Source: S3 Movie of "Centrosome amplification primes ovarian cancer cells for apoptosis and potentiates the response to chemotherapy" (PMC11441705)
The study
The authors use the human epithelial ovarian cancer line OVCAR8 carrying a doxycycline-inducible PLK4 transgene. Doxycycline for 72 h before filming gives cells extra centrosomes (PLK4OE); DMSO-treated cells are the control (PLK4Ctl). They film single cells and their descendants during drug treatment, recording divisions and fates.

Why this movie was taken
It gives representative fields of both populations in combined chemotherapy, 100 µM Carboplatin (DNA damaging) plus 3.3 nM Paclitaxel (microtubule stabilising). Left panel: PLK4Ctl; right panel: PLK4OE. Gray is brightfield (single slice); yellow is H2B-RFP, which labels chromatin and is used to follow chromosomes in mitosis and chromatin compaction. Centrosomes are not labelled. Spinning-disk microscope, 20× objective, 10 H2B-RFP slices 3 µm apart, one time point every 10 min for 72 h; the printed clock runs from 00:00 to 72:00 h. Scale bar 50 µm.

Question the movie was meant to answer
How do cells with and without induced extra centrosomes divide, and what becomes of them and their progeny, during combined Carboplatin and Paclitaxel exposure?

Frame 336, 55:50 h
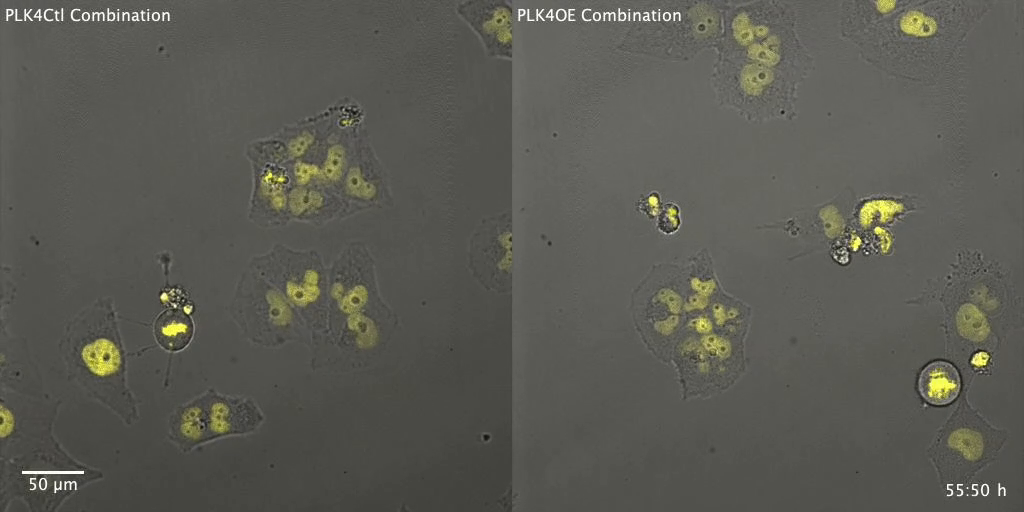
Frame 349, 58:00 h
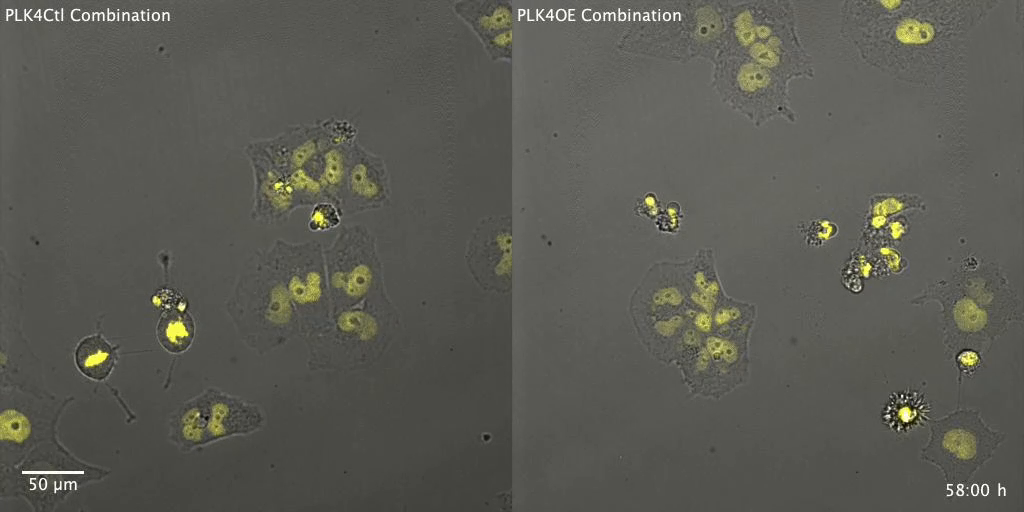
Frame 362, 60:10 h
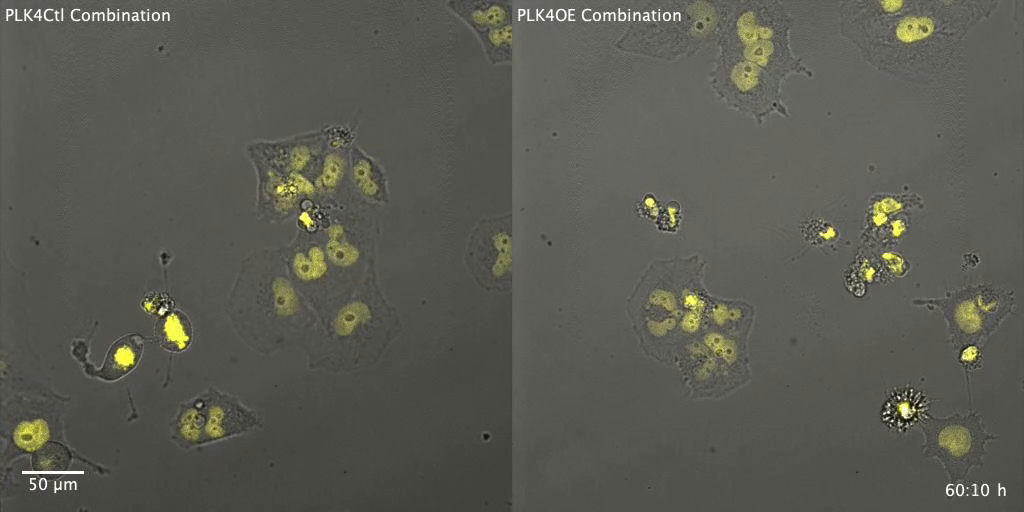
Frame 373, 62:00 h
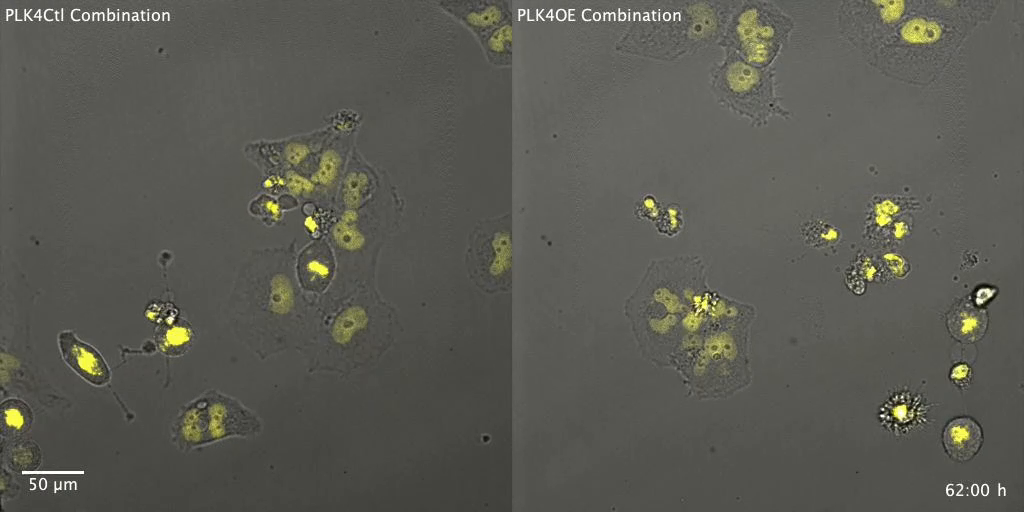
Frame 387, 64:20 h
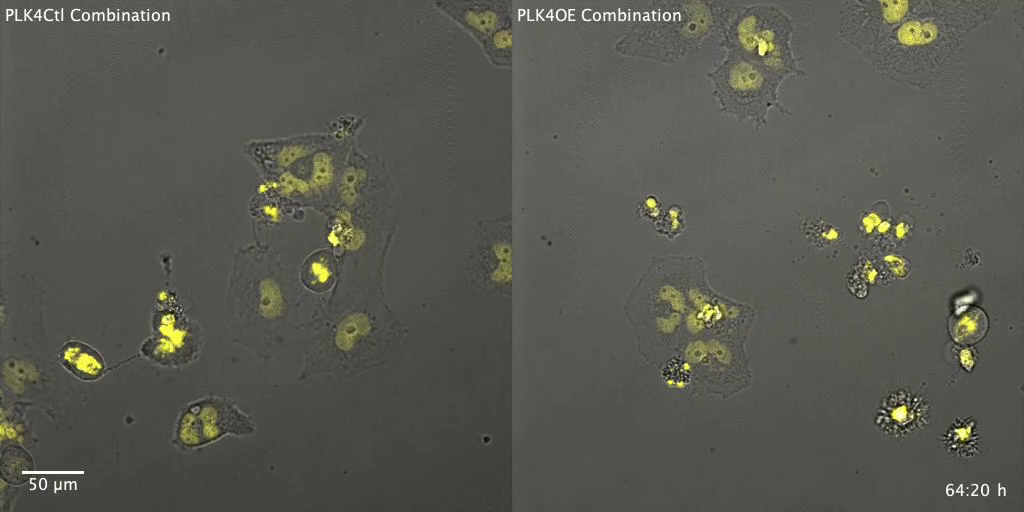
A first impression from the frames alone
Plates form first and then scatter during the hold, resembling cohesion fatigue. Seen: the first cell of the bright control pair makes a fairly compact plate by 55:30 h that becomes broad and ragged by about 57:30 h and never recovers. Its partner holds a compact plate at 57:30-58:00 h and then becomes a rounder, irregular mass. The central control cell has a plate from 62:00 h and an open, irregular mass at 65:20-65:40 h. The spread PLK4OE cell goes from an irregular plate to a ragged mass in about an hour. The repeated order is alignment, hours of delay, then loss of alignment. Established: in cells held at metaphase, spindle pulling can separate sister chromatids without anaphase, and the scattered chromatids reactivate the checkpoint. Inference: the late arrests may begin as modest delays that become self-sustaining, and exit with single chromatids would explain the many chromatin lumps afterwards. The notes consider only misalignment or plate rotation.

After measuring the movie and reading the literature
Drug-treated chromosome plates form, then come apart
In two sister cancer cells under combined carboplatin and paclitaxel, chromosomes lined up for about two hours and then drifted apart while the cells stayed stuck in division for many more hours, a look that fits, but does not prove, sister chromatids being pulled apart too early.

Cells that wait at metaphase keep pulling on paired sister chromatids. If the wait is long, pairs can come apart without anaphase, which re-arms the checkpoint. The first reader proposed this for four late mitoses. No test of the mechanism can be run here: neither kinetochores nor spindle poles are labelled.

As a description, it holds for two of the four, the bright control sisters, which are not independent. Cell A has a plate by 55:20, about 25 x 12 px for 1.5 h. From about 57:00 chromatin teeth leave both faces, and by 58:40 the mass covers 1.9 times the plate area and later extends 30-35 px. A turning disc cannot project beyond its own diameter, so this is real dispersal, although the mass also turns. It lasts until a multi-lobed exit near 63:50, followed by a flat cell full of chromatin lumps. Cell B has a compact plate from 57:30 to 59:00, widens from 59:10, and becomes a loose, elongated mass, with exit near 69-70 h. Its first widening could be tilt; its later extent could not easily be.

The other two do not fit. The central control cell broadens for under an hour, but the open figure at 65:20-65:40 is followed by a furrow and two masses at 65:50, and it had off-plate chromosomes from the start. The PLK4OE cell alternates between broad and narrow with no net change: a poorly aligned, turning plate, then death. It appears to be the authors' own death-in-mitosis example.

Holding alone does not always cause scattering. A central control plate at 29:30-32:00 keeps its width, turns face-on once, and divides. Carboplatin-only cells show reversible or ambiguous plate loss, and untreated cells show no clear case but hardly any long holds.

Stevens et al. describe the same sequence, with scattering after 78±25 min, long persistence and non-anaphase exit. Cisplatin weakens cohesion in HeLa, and replication stress drives fatigue through WAPL. But both Stevens and the replication-stress study found that taxol suppresses separation, and Stevens saw taxol itself break plates down. Paclitaxel also makes abnormal spindles in these control cells (S1J). Spindle collapse is thus the serious rival, and H2B at 20x every 10 min cannot tell chromatids from chromosomes.

The source paper scores mitotic outcomes and first-mitosis lengths, not plate loss. Cohesion fatigue is about even odds for A and somewhat less for B: a plausible new setting for a known process, resting on one sister pair.

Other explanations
(1) Paclitaxel-driven spindle collapse or late multipolarity, with sisters still paired: about 35% for A/B. For: S1H-S1J show multipolar and, in PLK4Ctl, many pseudo-bipolar spindles under paclitaxel; Stevens reports taxol plate breakdown in control cells; B changes shape as it loses the plate. Against: in A teeth leave both faces almost symmetrically.

(2) Slow, bridged or partial anaphase from unresolved DNA damage: about 15-20% for A/B, most likely for C. Against for A/B: no furrow for more than 6 h.

(3) Plate rotation only: excluded for A by extent, not excluded for early B, unlikely for late B, best for D and for single-frame changes such as frame 184 of the central control cell.

(4) Display or segmentation artefact: A's change holds at three thresholds; saturation prevents intensity use.

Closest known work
PMC3149067 (Stevens 2011, opened), the nearest: prolonged metaphase gives uneven chromatid separation, scatter, at least 8 h persistence and non-anaphase exit or death. Same morphology and order; different perturbations, and taxol inhibited it there.

PMC5732777 (opened): PARP inhibitors, cisplatin and topoisomerase drugs cause scattering or alignment failure and weakened cohesion in HeLa; the abstract includes ovarian cells for olaparib. Closest for platinum; cisplatin gave mainly alignment failure.

PMC6748914 (opened): replication stress gives WAPL-dependent fatigue and mitotic death; taxol suppresses the moderate/severe form.

PMC3492190 (abstract only): fatigue explains checkpoint-dependent arrest after APC/C inhibition.

Left as new: only the setting, two sister OVCAR8 cells under carboplatin plus low-dose paclitaxel.

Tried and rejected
Pure rotation for A: rejected by extent of 30-35 px against a 25 px plate, at three thresholds. Scatter in D: rejected, no trend. Sustained scatter in C: rejected, division follows. Large multinucleate PLK4OE cell at 54:40-56:10: never aligned; its tracking failed in a check, so it is judged by eye only. Automatic plate tracks also catch corpses and bright nuclei, so no rates are drawn from them. First tracking of A failed from a wrong seed, redone. The scale-bar measurement did not run.

Measurements against my reading: A's late area (423) is below a face-on disc's (about 490), so area alone proves nothing; B's length fell from 24.7 to 21.9 px as it widened, as tilt would give; A briefly measures 21.8 x 21.4 px at frame 379; a 2.5 h plate in the central control cell did not scatter; S5 cells return to plate-like width.

